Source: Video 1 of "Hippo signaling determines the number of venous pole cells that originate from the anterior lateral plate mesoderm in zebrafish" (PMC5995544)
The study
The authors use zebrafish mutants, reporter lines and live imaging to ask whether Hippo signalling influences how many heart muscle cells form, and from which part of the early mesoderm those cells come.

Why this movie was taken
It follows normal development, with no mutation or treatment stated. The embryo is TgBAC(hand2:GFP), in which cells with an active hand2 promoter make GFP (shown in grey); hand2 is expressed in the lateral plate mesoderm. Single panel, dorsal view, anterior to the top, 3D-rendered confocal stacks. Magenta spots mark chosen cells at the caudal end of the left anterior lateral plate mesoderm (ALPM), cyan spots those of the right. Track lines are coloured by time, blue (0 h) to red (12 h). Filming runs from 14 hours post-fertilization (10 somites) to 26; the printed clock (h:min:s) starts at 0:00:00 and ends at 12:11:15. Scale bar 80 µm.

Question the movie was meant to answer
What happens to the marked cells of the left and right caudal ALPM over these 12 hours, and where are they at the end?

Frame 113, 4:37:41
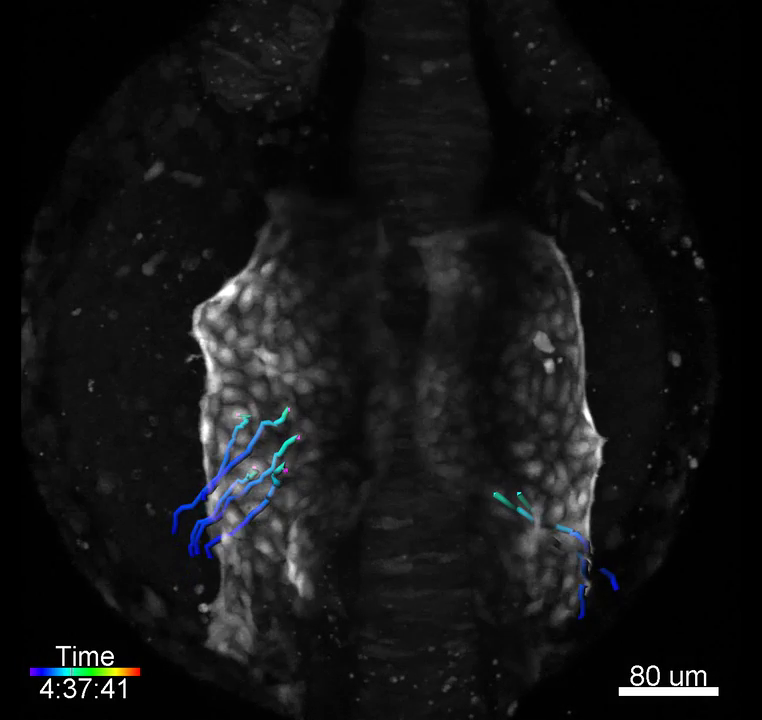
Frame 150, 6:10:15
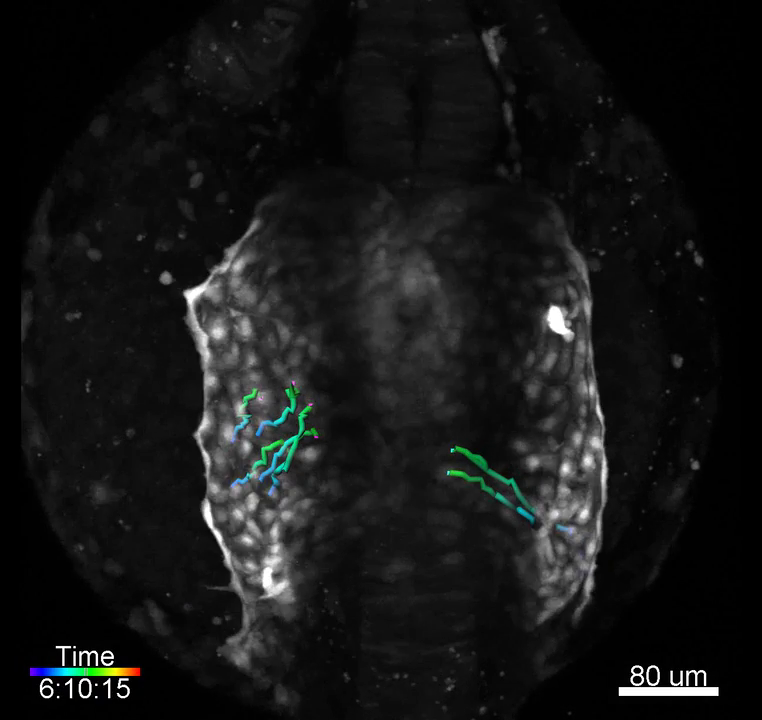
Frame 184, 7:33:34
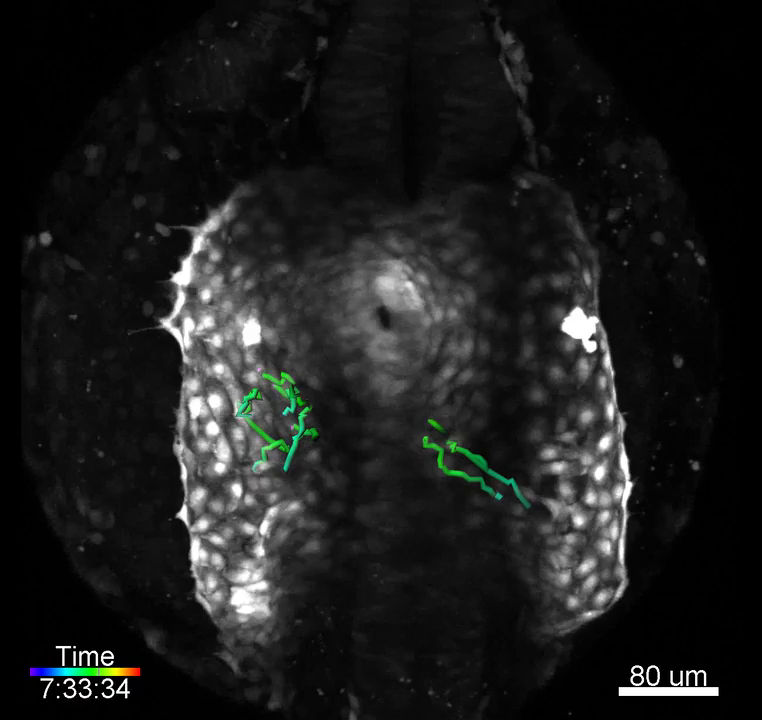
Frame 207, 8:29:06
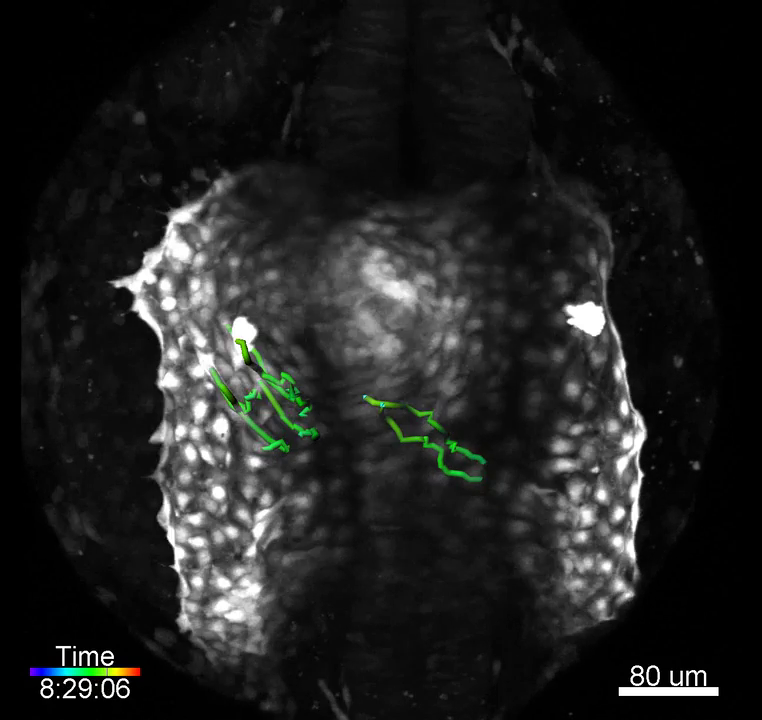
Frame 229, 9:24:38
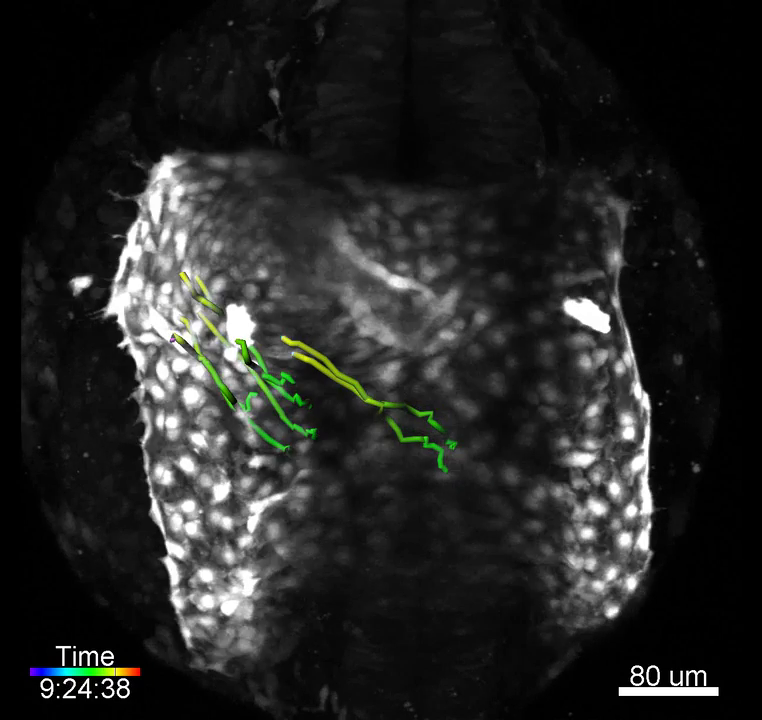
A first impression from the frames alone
Bilaterally matched, intensely bright bodies appear hours apart, the right one first. Frames: a faint cell in the right sheet (about frames 94-113) becomes a bright spindle by frame 127 and a saturated, irregular clump by frame 144. A matching body emerges in the left sheet around frames 170-184, roughly 2.5 h later. At 7:33 the two lie almost equidistant from the midline and at nearly the same axial level. Both persist to the end, drift only slowly anteriorly, and far outshine and outsize their neighbours while marked cells flow past. The notes never mention them. Inference: such matched positions suggest a real paired structure rather than random debris, such as a hand2-positive neural crest or ganglion precursor group, a fold or pouch contact, or transgene expression driven by the insertion site. Chance dying or autofluorescent cells remain possible. The staggered onset could be left-right asymmetry or chance.

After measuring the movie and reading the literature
Paired bright throat-pouch cell clusters beside the heart
Two very bright mirror-image cell clumps that switch on beside the forming zebrafish heart match a structure the authors label the pharyngeal pouch in other embryos; only the head start of the right clump, seen in one embryo, was not found in print.

Three tests that would settle identity and asymmetry could not be run: no pouch-marker stain, no depth data, and no sibling movie. What follows rests on one embryo plus the paper's stills.

In this embryo two compact, very bright cell clumps, one per side, form beside the heart field and stay to the end. At frame 184 they are almost mirror images: 4 µm apart along the body axis, and roughly 137 and 129 µm from my estimate of the midline.

On the right, the build-up can be followed. A speck and a dim cell come first, a second cell lights up in front, the two come to touch at frames 113-117 and look like one body by 120, and smaller pieces join later. Whether they adhere or only overlap in the projection is untested. Brightness climbs for about an hour and a half while the surroundings stay dim. The left clump becomes visible within one 9-minute step at frame 173. At equal brightness the right leads by 1.7-2.0 h, not 2.5 h. I tested two trivial causes. There is no gain step at that moment. Pasting the young right clump into the brighter left site shows that about its first hour would be hidden, but not the later stages. The lag in strong brightness is thus real on screen; depth remains untested.

The identity is ordinary. In 8 of 8 left-side close-ups of the same reporter at 26 hpf the source paper shows a compact body in this place, and labels it "pp", pharyngeal pouch, in 4 of them. hand2 mRNA forms a paired focus in 7 of 8 pictured embryos at 22 hpf, which argues against debris, autofluorescence and insertion-site effects. Against this: a low-gain whole-width GFP view shows no clear pair (0 of 2), the yap1/wwtr1 double mutant has no clean spot pair, and every labelled pp is on the left. Bilateral pharyngeal endoderm clusters at 20 hpf are known from nkx2.3; arch-artery clusters are described from 22 hpf.

So the first reader's "real paired structure", with a pouch among the options, fits best; crest, ganglion and transgene artefact are less likely. The right-first order was not found in print. Figure 4A shows this same embryo with only the right clump clearly bright at 20.5 hpf, without comment. In the 7 paired in situs both sides are already on at 22 hpf; the right looks heavier in several, by eye only. A general asymmetry cannot be claimed from 1 of 1 embryo. Scoring hand2 with a pouch marker on both sides at 18.5-21 hpf in many embryos would decide it.

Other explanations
Identity:
1. Dying cells, debris or autofluorescence (about 3%). For: early right fragments and the round satellite look like debris. Against: brightness rises for over an hour, bodies persist, a mirror partner forms, and mRNA marks the same place in 7 of 8 embryos.
2. Insertion-site transgene expression (about 2%). Against: endogenous mRNA foci.
3. hand2-positive neural crest or ganglion precursors (about 10%). For: Isl1-positive cells lie at or near pp. Against: authors' label; no crest marker available either way.
4. Arch-artery mesoderm cluster (about 8%). For: the paper's nkx2.5 in situ also has a small pair of spots. Against: those look more caudal and medial by eye, and such clusters are reported to pile up from 22 hpf, later than the 18-21 hpf onset here.
Delay:
5. Systematic right-first asymmetry (about 15%). For: 1.7-2.0 h lag in 1 of 1 embryo, not due to a gain step nor wholly to background; by eye, unmeasured, the right mRNA spot looks somewhat heavier in several of the 7 pictured pairs. Against: n = 1, and both sides are already on at 22 hpf in 7 of 7 pairs.
6. Single-embryo variation, tilt or depth (about 85%). For: n = 1, unequal sheets, left site overlain by brighter cells. Against: none of these was demonstrated.

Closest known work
PMC5995544 (source, opened) is the nearest: same line, same-looking body labelled pharyngeal pouch at 26 hpf, paired mRNA spots at 22 hpf. Left as new: only the time course from 17.5 to 21 hpf and the right-first order, in one embryo.
PMC6392332 (opened, keyword passages): bilateral loosely arrayed clusters of pharyngeal endoderm cells with nkx2.3 at 20 hpf; similar stage and layout, different gene, no hand2 passage found.
PMC7847271 (opened, passages): nkx2.5 arch-artery clusters pile up from 22 hpf; similar clustering, but mesodermal and in arches 3-6.
PMC8967825 (opened, passages): hand2:EGFP time-lapse of arches, fins, pericardium; no paired bright body in the passages read.
PMC11634778 (opened, passages): TgBAC(hand2:EGFP) recapitulates endogenous hand2 in multiple tissues; no pouch passage found.
PMC3691169 (opened, passages): edn1 and hand2 in arch outgrowth at 24-32 hpf; pouch used as a landmark.

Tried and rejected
Gain or display step as cause of the sudden left onset: rejected. Left background as full cause of the lag: rejected by the paste-in test, though it hides about the first hour; this corrects my first draft. Splices: only regular repeats. Automatic peak tracking jumped to neighbours in some later frames (right at 210, 218), so areas and positions come from a check. Left tracking before frame 173 followed unrelated cells and is not used. A first script crashed. Searches for hand2 in zebrafish pouches, pouch left-right timing (19) and nkx2.5 clusters (21) gave no direct match in titles and abstracts.

